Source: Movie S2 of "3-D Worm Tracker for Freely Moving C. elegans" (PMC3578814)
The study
The authors build a stereoscopic tracker, with two synchronised cameras at right angles, to record the position and posture of C. elegans in a three-dimensional medium instead of on a flat plate.

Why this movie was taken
It illustrates the trajectory analysis. One young adult (day 1) wild-type N2 hermaphrodite is in 2.5% gelatin in M9 buffer, in a 1 × 1 × 1.5 cm cuvette. Imaging is by transmitted light, unstained; the worm is dark on grey after background processing. Bottom left: X-Z view; bottom right: Y-Z view. The axis arrows show X and Y increasing to the left and Z upward. Top: 3-D plot of the worm's position (axes 0 to 6 mm), combining its centre of mass in both views. Black dots are positions; coloured dots, arrows and text are added by the authors, the arrows showing movement direction. The paper does not explain the dot colours. Images were taken every 2 s, 38 s in total; the movie file repeats many frames. No clock is printed.

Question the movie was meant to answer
How do the worm's position and direction of movement change over time along the three axes?

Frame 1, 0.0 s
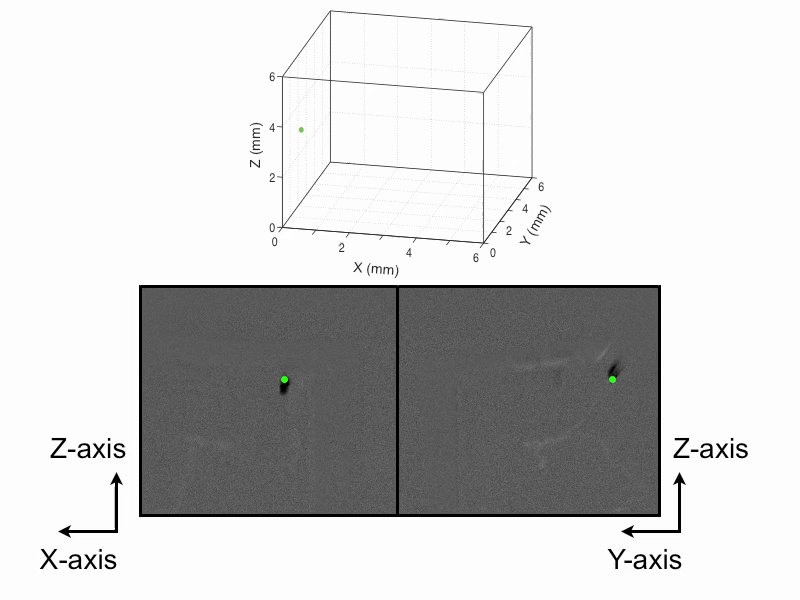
The system is a single young adult hermaphrodite crawling through gelatin that supports it on all sides. Its 95 body-wall muscle cells run lengthwise in four quadrants, pulling against a flexible cuticle and pressurised body cavity. Cholinergic motor neurons contract one side while GABAergic neurons relax the other, and stretch feedback helps pass the bend along the body. Pushing against the gel turns these bends into thrust. Command interneurons set direction, in the conventional scheme AVB and PVC favouring forward runs and AVA, AVD and AVE reversals, although ablations show that the command cells act collectively rather than as simple switches [PMC3788333].

On agar the worm lies on its side, so its dorsoventral bends stay in the plane of the plate. In gelatin that constraint is gone, and rolling or three-dimensional head bends could steer it along any axis. The movie asks how its position and heading change in X, Y and Z.

At the start, the worm appears as one short, dark body, nearly along Z in the X-Z view and slanted in the Y-Z view. Its axis is therefore tilted within roughly one Y-Z plane, which does not show a three-dimensional bend. It looks compact in both views, perhaps because it is bent, partly out of focus or partly under the authors' marker. Only one position is plotted, and head and tail cannot be told apart, so neither speed nor direction is known yet.

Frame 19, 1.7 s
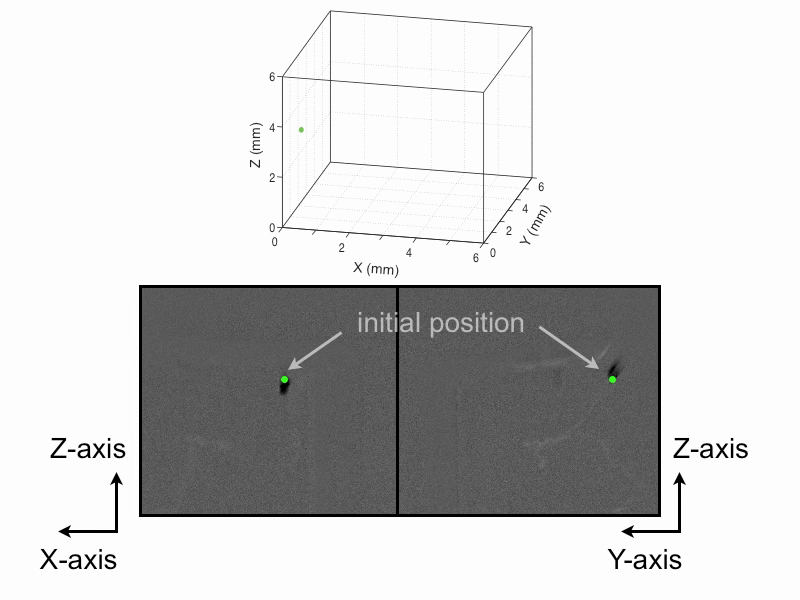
The worm shows no measurable movement here: its body keeps the same place, tilt and outline in both views, and the plot still holds one point, which the authors now label as the initial position. This does not show that the worm paused. Images were taken only every 2 s and the file repeats frames, so this is probably one recorded instant held on screen. Whether the motor circuit was driving a forward run, a reversal or a rest therefore remains unknown, and the point serves only as the origin for later displacement along X, Y and Z.

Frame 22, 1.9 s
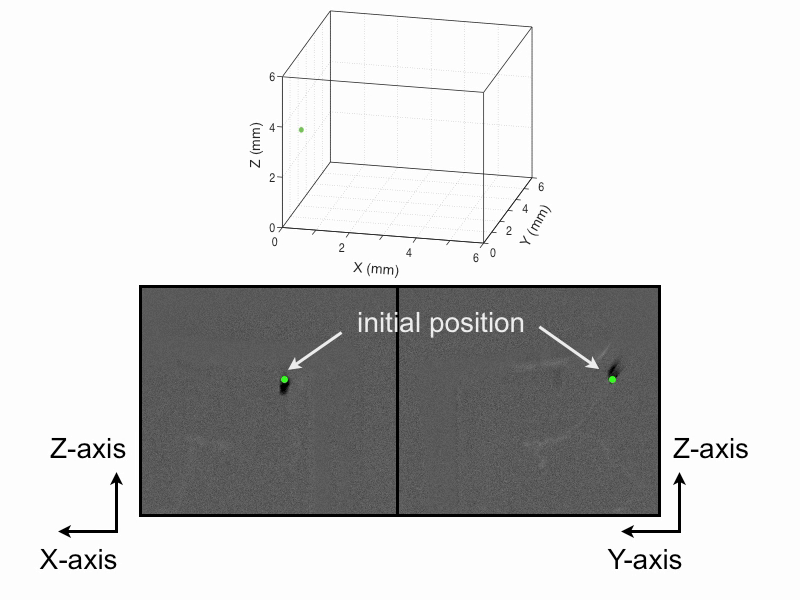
The worm shows no change in position or posture over this interval. Its dark body keeps the same place and tilt in both views, and the plot still holds a single centre-of-mass point; only the authors' label has brightened. Because this is most likely still the same recorded instant, it gives no evidence of a pause, and the activity of the forward and reversal circuits remains unknown. A crawling worm's bends would need a second, distinct image before they could be read as displacement.

The faint pale, curved traces in the Y-Z view are also unchanged. They are probably left by the background processing, perhaps where a worm lay in the reference images, so they should not be read as a second animal or as a path this worm has just taken.

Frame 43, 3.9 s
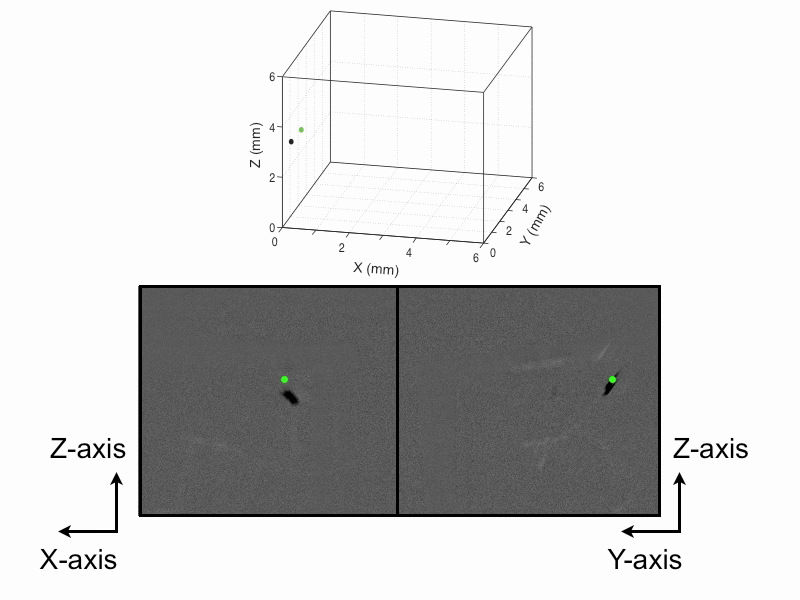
The worm has now moved and reoriented, so its motor circuit is driving locomotion. Compared with the marked start, its body lies about 0.6 mm lower in Z and nearly 0.3 mm lower in X, with only a small shift along Y. If these are consecutive images 2 s apart, the centre of mass moved at roughly 0.3 mm/s, plausible for crawling; the figure is approximate because the two views disagree slightly on the starting height. Passive sinking is unlikely, because the gel supports the body and the worm also turned: its axis changed from nearly upright to oblique in the X-Z view.

The axis is now tilted in both views, so it has components in X, Y and Z, though a tilted straight body is still not a three-dimensional bend. The worm advanced roughly along its own length, as expected when dorsoventral waves push against the gel. Head and tail remain indistinguishable, so this could be an AVB/PVC-driven forward run or a reversal.

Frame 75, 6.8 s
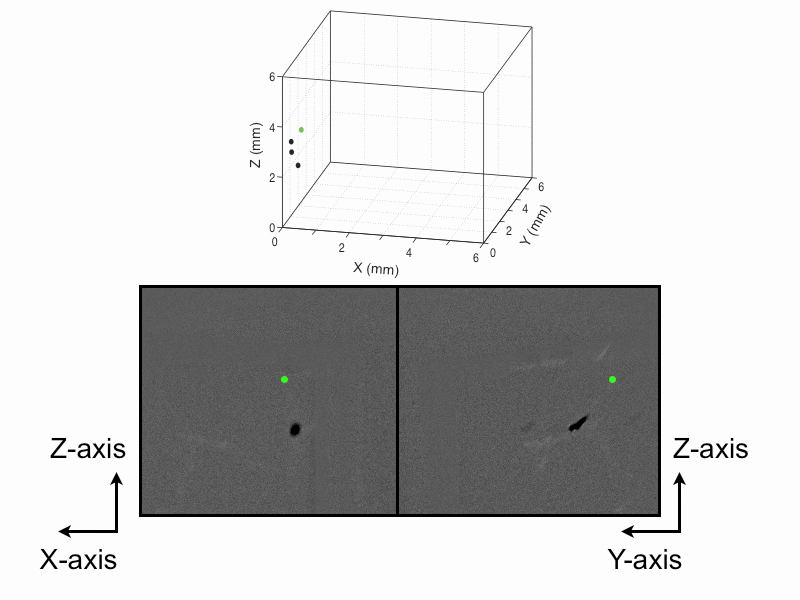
The worm is making a sustained run down through the gel and turning into Y. Two new positions show it descending about 1.6 mm in Z while gaining about 1.4 mm in Y, with only a small early decrease in X. It covers about 2.1 mm, or 0.5 to 0.6 mm/s if the two steps are 2 s each, faster than the first step. So much lateral travel further weakens passive sinking.

The body points along this path in the Y-Z view, so thrust carries it along its own axis, with the lower, higher-Y end leading. In the X-Z view it goes from oblique to upright to nearly round, which probably reflects foreshortening as the axis loses its X component and swings toward Y. The kinked outline in the Y-Z view suggests a body bend, but its dorsoventral plane cannot be identified.

Such persistent travel favours an AVB/PVC-driven forward run, since reversals on agar are usually brief, but the head remains unresolved.

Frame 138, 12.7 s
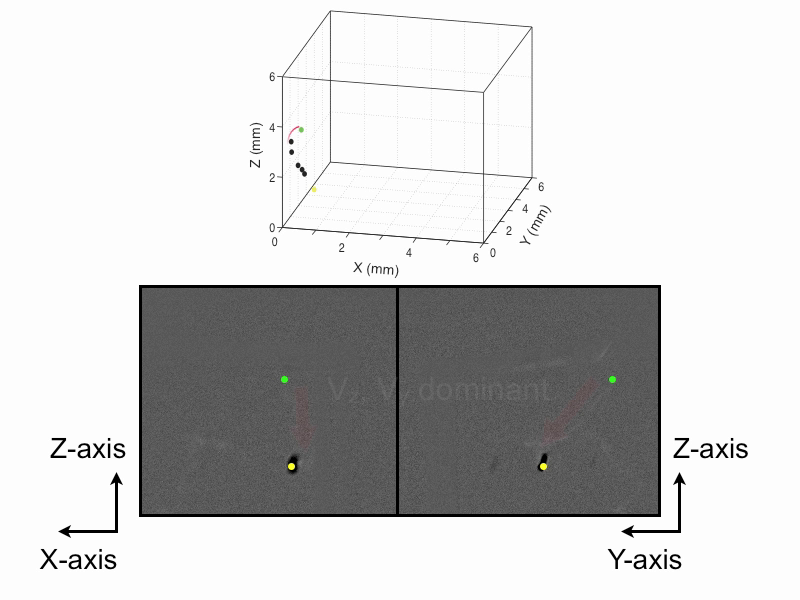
The worm keeps running in one direction through the gel, and late in the interval it steers from a diagonal course to a steep descent. For two steps it gains Y slightly faster than it loses Z, about 1.2 mm against 0.9 mm. It then drops mainly along Z, by about 0.8 mm with half as much gain in Y, while X changes little. Its body turns with its path, from oblique to nearly upright in the Y-Z view, as expected if self-generated waves push it along its own axis; passive sinking would not require this alignment.

At 2 s per step, speed is roughly 0.35 to 0.45 mm/s. The wide final gap in the plot partly reflects the new direction, because Y and Z motion partly cancel in that projection.

The gradual turn without backtracking further favours an AVB/PVC-driven forward run, probably steered by biased head and neck bending. The authors' emerging arrows and label likewise mark the Z and Y velocity components as dominant. Swimming adults orient downward [PMC8439010], whereas adults in another vertical-migration assay moved upward [PMC12670890], so this descent cannot be read as gravitaxis from one track.

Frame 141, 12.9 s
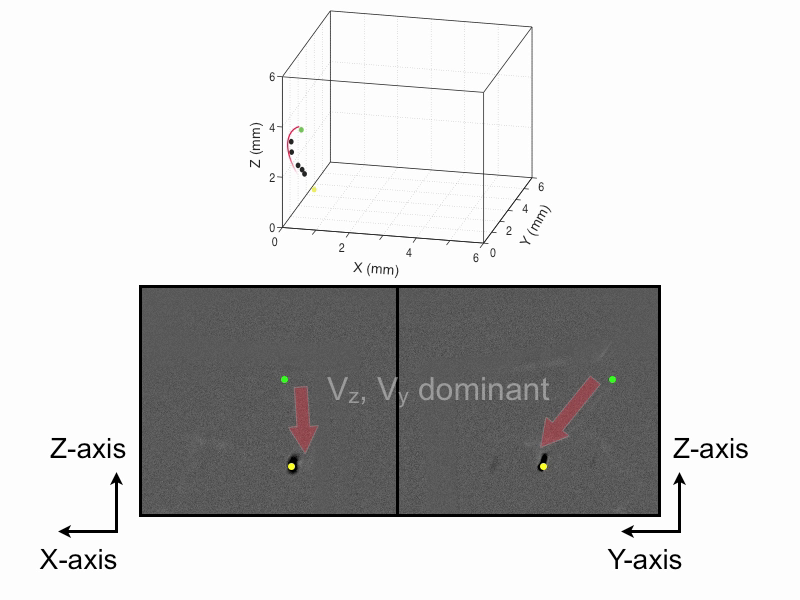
The worm shows no new movement here: its body and centre of mass keep the same place and tilt in both views while the authors' arrows fade in. This is probably one recorded image held for annotation, so it is no evidence of a pause.

The annotation does summarise the completed run. From the marked start, the worm has descended about 3.8 mm in Z and gained about 3.2 mm in Y, with only about 0.4 mm of change in X. That is a net displacement of about 5 mm, several adult body lengths, or just over 0.4 mm/s if the six plotted steps took 2 s each. Reversals on agar seldom last this long, so the distance supports an AVB/PVC-driven forward run, though the head is still unresolved.

In the Y-Z view the body is steeper than the authors' diagonal arrow, because that arrow averages over the late turn toward Z.

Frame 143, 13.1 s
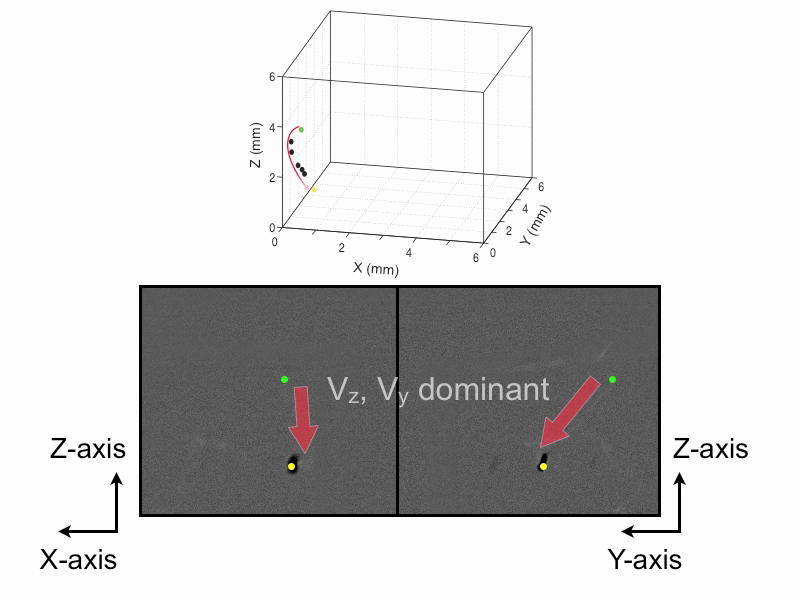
The worm again shows no new movement: its dark body and centre of mass keep the same place and tilt in both views, while only the authors' overlay grows stronger and their curved arrow in the plot reaches the latest position. This is probably still the same held image, so it says nothing about whether the motor circuit kept driving the run, slowed it or switched to a reversal.

The completed arrow traces one continuous descent with no doubling back among the plotted positions, consistent with the earlier reading of a sustained, probably forward run. Its smoothness is drawn, however. With one image every 2 s, it cannot show the individual body waves that produced thrust, or any brief pause or reversal between samples. Part of its curve also comes from projecting the Y and Z displacements onto a flat plot, so it should not be read directly as the worm's turning angle.

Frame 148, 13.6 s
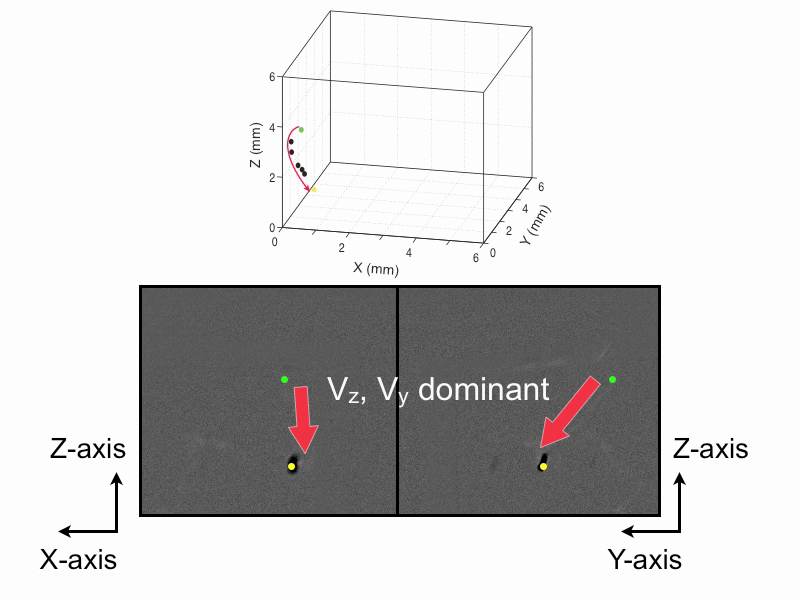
The worm shows no new movement: its body and latest centre of mass stay in the same place, with the same tilt in both views, while the authors' arrows and label reach full strength. This is almost certainly still the held image, so it reveals neither a rest nor a change in motor command.

The finished label, naming Z and Y velocity as dominant, describes the run in the cuvette's axes, not the worm's. Its motor circuit drives bends along the body, and thrust follows the body axis, so the balance among X, Y and Z depends on how the worm is oriented in the gel. The small net X change therefore means that its heading stayed close to the Y-Z plane; it does not by itself show that the worm was unable to push along X. The next distinct image is needed to show whether it keeps that heading or steers out of the plane.

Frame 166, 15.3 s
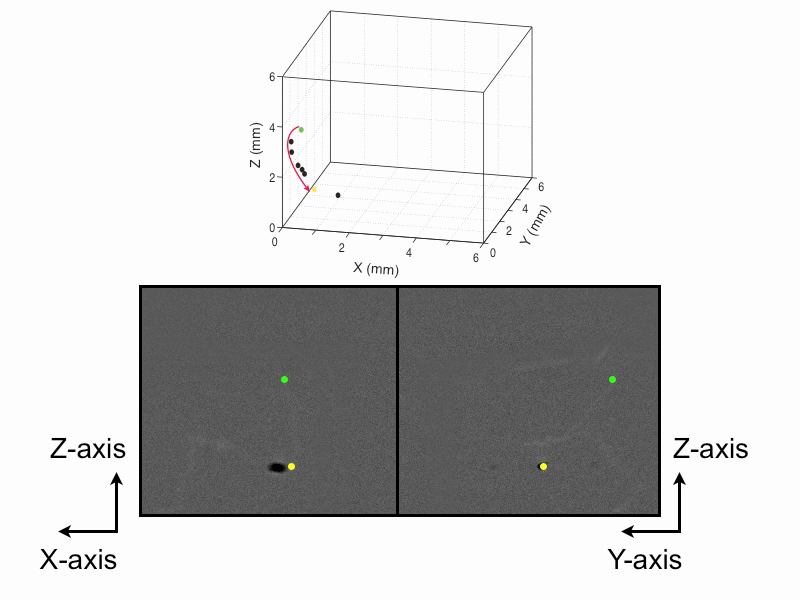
The worm has turned sharply out of the Y-Z plane and now travels along +X. Its body, nearly upright before, lies along X in the X-Z view and shrinks to a spot in the Y-Z view, where it is seen almost end-on beside the authors' marker. Its centre of mass gains roughly 0.7 mm in X, with little change in Y or Z. That is just under 0.4 mm/s if this is one 2 s step, so the turn cost it little speed.

The body now lies just beyond where its lower, leading end was, as if it followed that end around a corner. This fits a continued AVB/PVC-driven forward run steered by the head, although a brief reversal or omega turn between images is possible.

The earlier turn lay near the Y-Z plane and this one nearer X-Z, so the worm may have rolled its dorsoventral bending plane or bent its head sideways, using head muscles that can be controlled more independently than the body's. Swimming worms do slowly rotate their bending plane [PMC6040744], but roll is not resolved here. A floor is an unlikely cause: the pale residue of a worm reaches nearly 2 mm lower in both views, so gel probably continues below.

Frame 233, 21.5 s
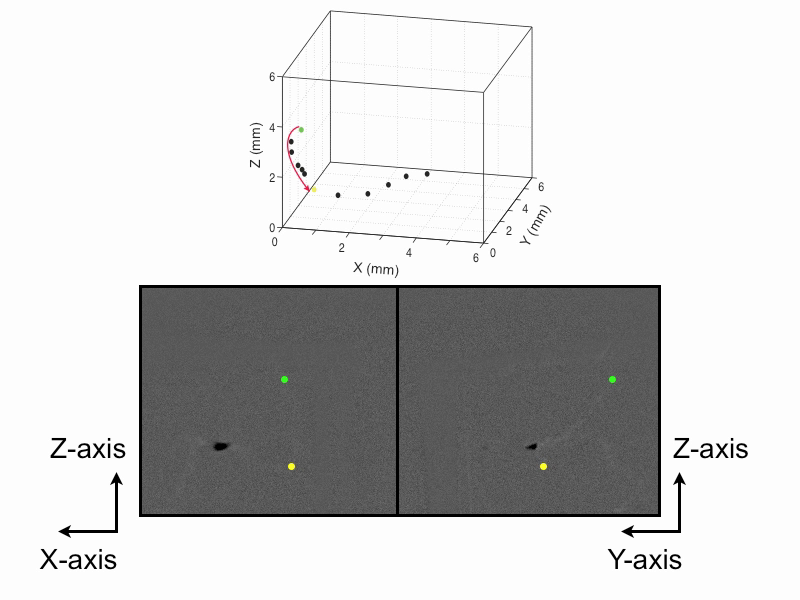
The worm keeps running along +X but now climbs. Four new positions carry it about 2.5 mm further in X, roughly 0.9 mm up in Z and about 0.4 mm along Y, at 0.3 to 0.45 mm/s if each step took 2 s. It first stays nearly level, then tilts its leading end upward in the X-Z view and gains Z, and finally levels off. Rising in the gel needs active thrust, so sinking cannot explain this phase.

Body waves alone probably did not produce the climb, which is large for a crawling adult's wave amplitude, so the worm probably steered upward through biased head and neck bends. Its kinked, then oblique outline in the Y-Z view shows changing bend or tilt, but roll cannot be resolved. Continued progress without backtracking again favours AVB/PVC-driven forward movement.

The worm has reached a pale trace visible earlier in both views, suggesting those traces are reference-image residue of its later positions, not a channel it is following.

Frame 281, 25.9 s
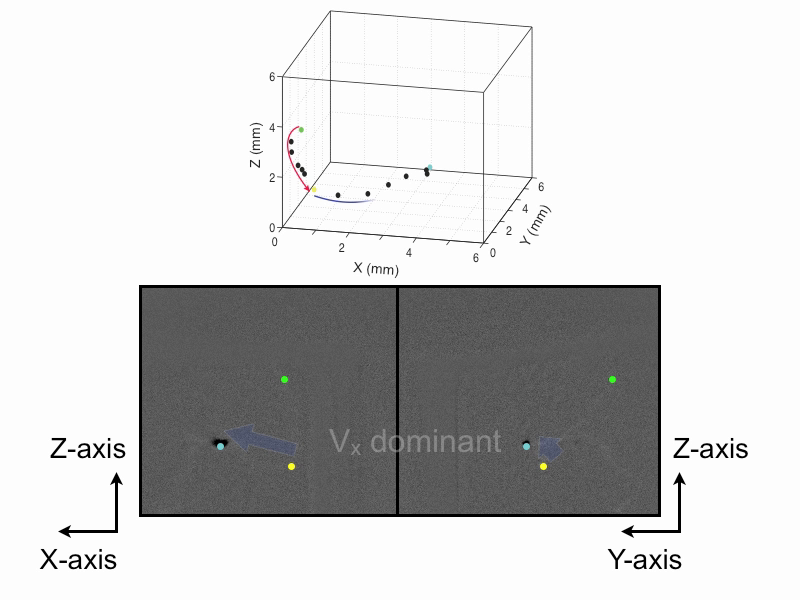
The worm has almost stopped advancing and is changing posture in place, interrupting its run along +X. Its two new centre-of-mass positions add only about 0.3 mm net, mostly along Y and Z with almost no gain in X. Its speed falls to roughly 0.1 mm/s if each step took 2 s. This is not only a held image, because the body changes: in the X-Z view it goes from elongated to thick and compact and back to elongated, while the Y-Z view ends with it as a small spot. That last pairing means the body lies mostly along X again. The notch that makes it look arched is where the authors' dot covers it, so no bend can be read from that outline.

The muscles are thus still reshaping the body without carrying it forward. The worm is probably pausing or searching with its head; in agarose, an adult was seen to pause with exploratory head movements at the end of each forward phase, before reversing [PMC6040744]. A brief AVA-driven reversal between images or slowed forward crawling remains possible. The final posture is held while the authors label X velocity as dominant, which sums up the completed run rather than this slowdown.

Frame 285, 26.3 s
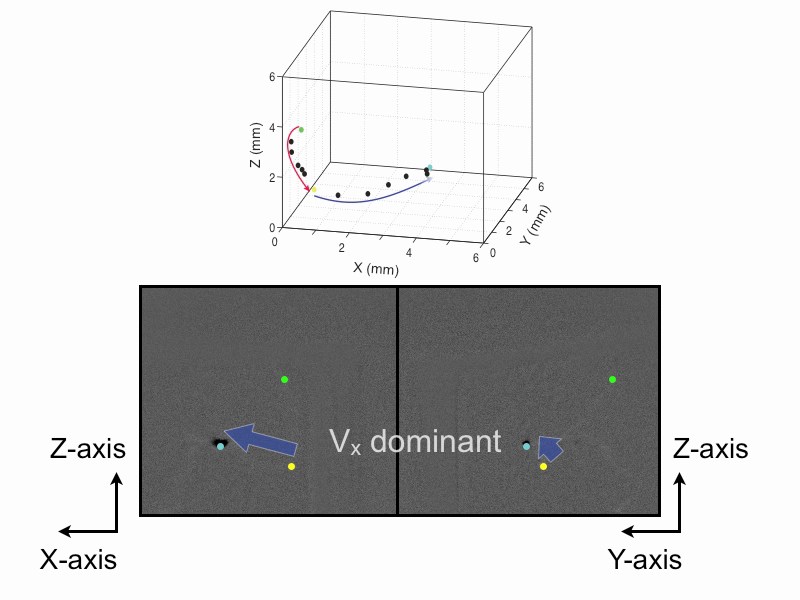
The worm shows no new movement here: its elongated outline in the X-Z view, its spot-like form in the Y-Z view and its centre of mass all stay unchanged while the authors' arrows and label grow stronger. This is almost certainly one held image, so it cannot show whether the worm is resting, reversing or steering.

The annotation does sum up the second run. From its start, the worm has gained about 3.3 mm in X but only about 0.8 to 0.9 mm each in Y and Z. If the seven steps took 2 s each, net speed was about 0.25 mm/s, below the first run's 0.4 mm/s, partly because of the late slowdown. The smooth drawn arrow hides that slowdown, whereas the clustered final positions preserve it. The worm has changed from sustained travel to near-standstill, but the next distinct image must show whether a new heading follows.

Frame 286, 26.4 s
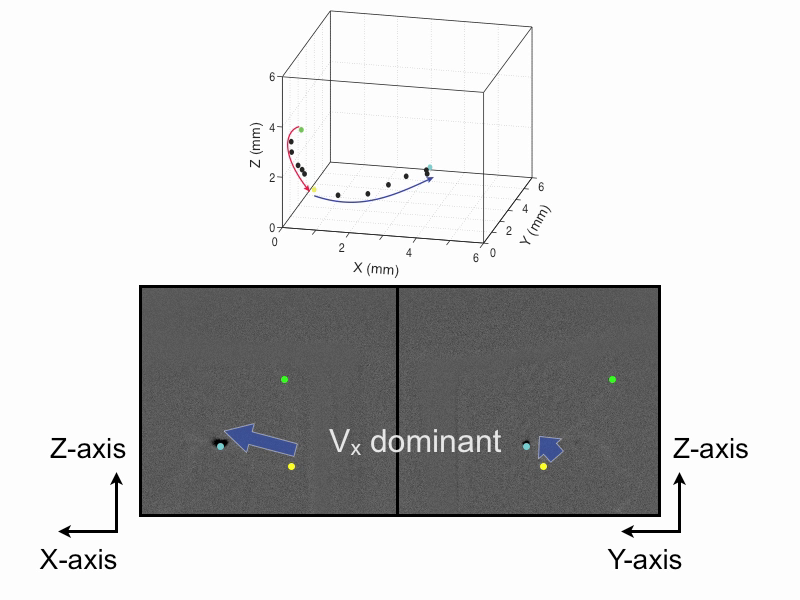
The worm shows no new movement here: its elongated body in the X-Z view, its spot-like form in the Y-Z view and its centre of mass are all unchanged while the authors' plotted arrow finishes fading in. This is almost certainly still the held image, so it cannot tell us whether the motor circuit is pausing, reversing or steering.

The two finished arrows show that the worm's dominant axes changed from Y and Z to X between runs. Nothing in the gel's geometry is known to have changed, so the worm probably redirected the same body-wave thrust by reorienting its head and body. The second arrow's upward sweep in the plot should not be read as climb alone, because gains in Y and Z both displace points upward in this projection.

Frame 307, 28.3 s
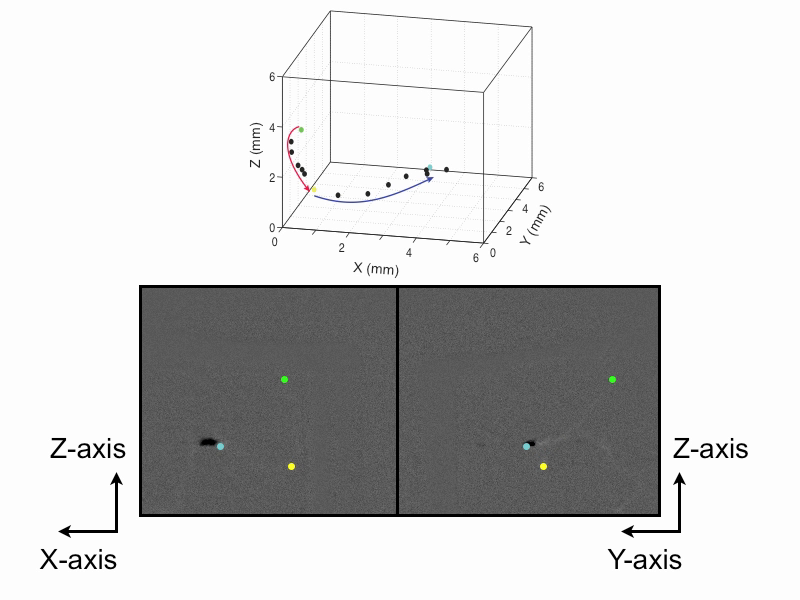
The worm has resumed travelling along +X after its slowdown, so its motor circuit is again turning body bends into forward progress. Its new centre of mass lies about 0.5 mm further in X, with Z nearly unchanged and Y about 0.2 mm lower. If this is one 2 s step, that is roughly 0.3 mm/s, close to its earlier pace. The body still lies along X in the X-Z view, while the Y-Z view shows it short and slightly slanted, mostly end-on. Its axis is again aligned with its travel, as expected when waves push against the gel.

The run was therefore interrupted rather than ended: travel is still mainly along +X, although the course now leans toward −Y instead of +Y, a change of roughly 40°. That argues against a full turn-around at the slowdown. A pause or slow head-steering bend is more likely, though a brief AVA-driven reversal between images remains possible. The loss of Y, after a steady gain, hints at a new steering bias.

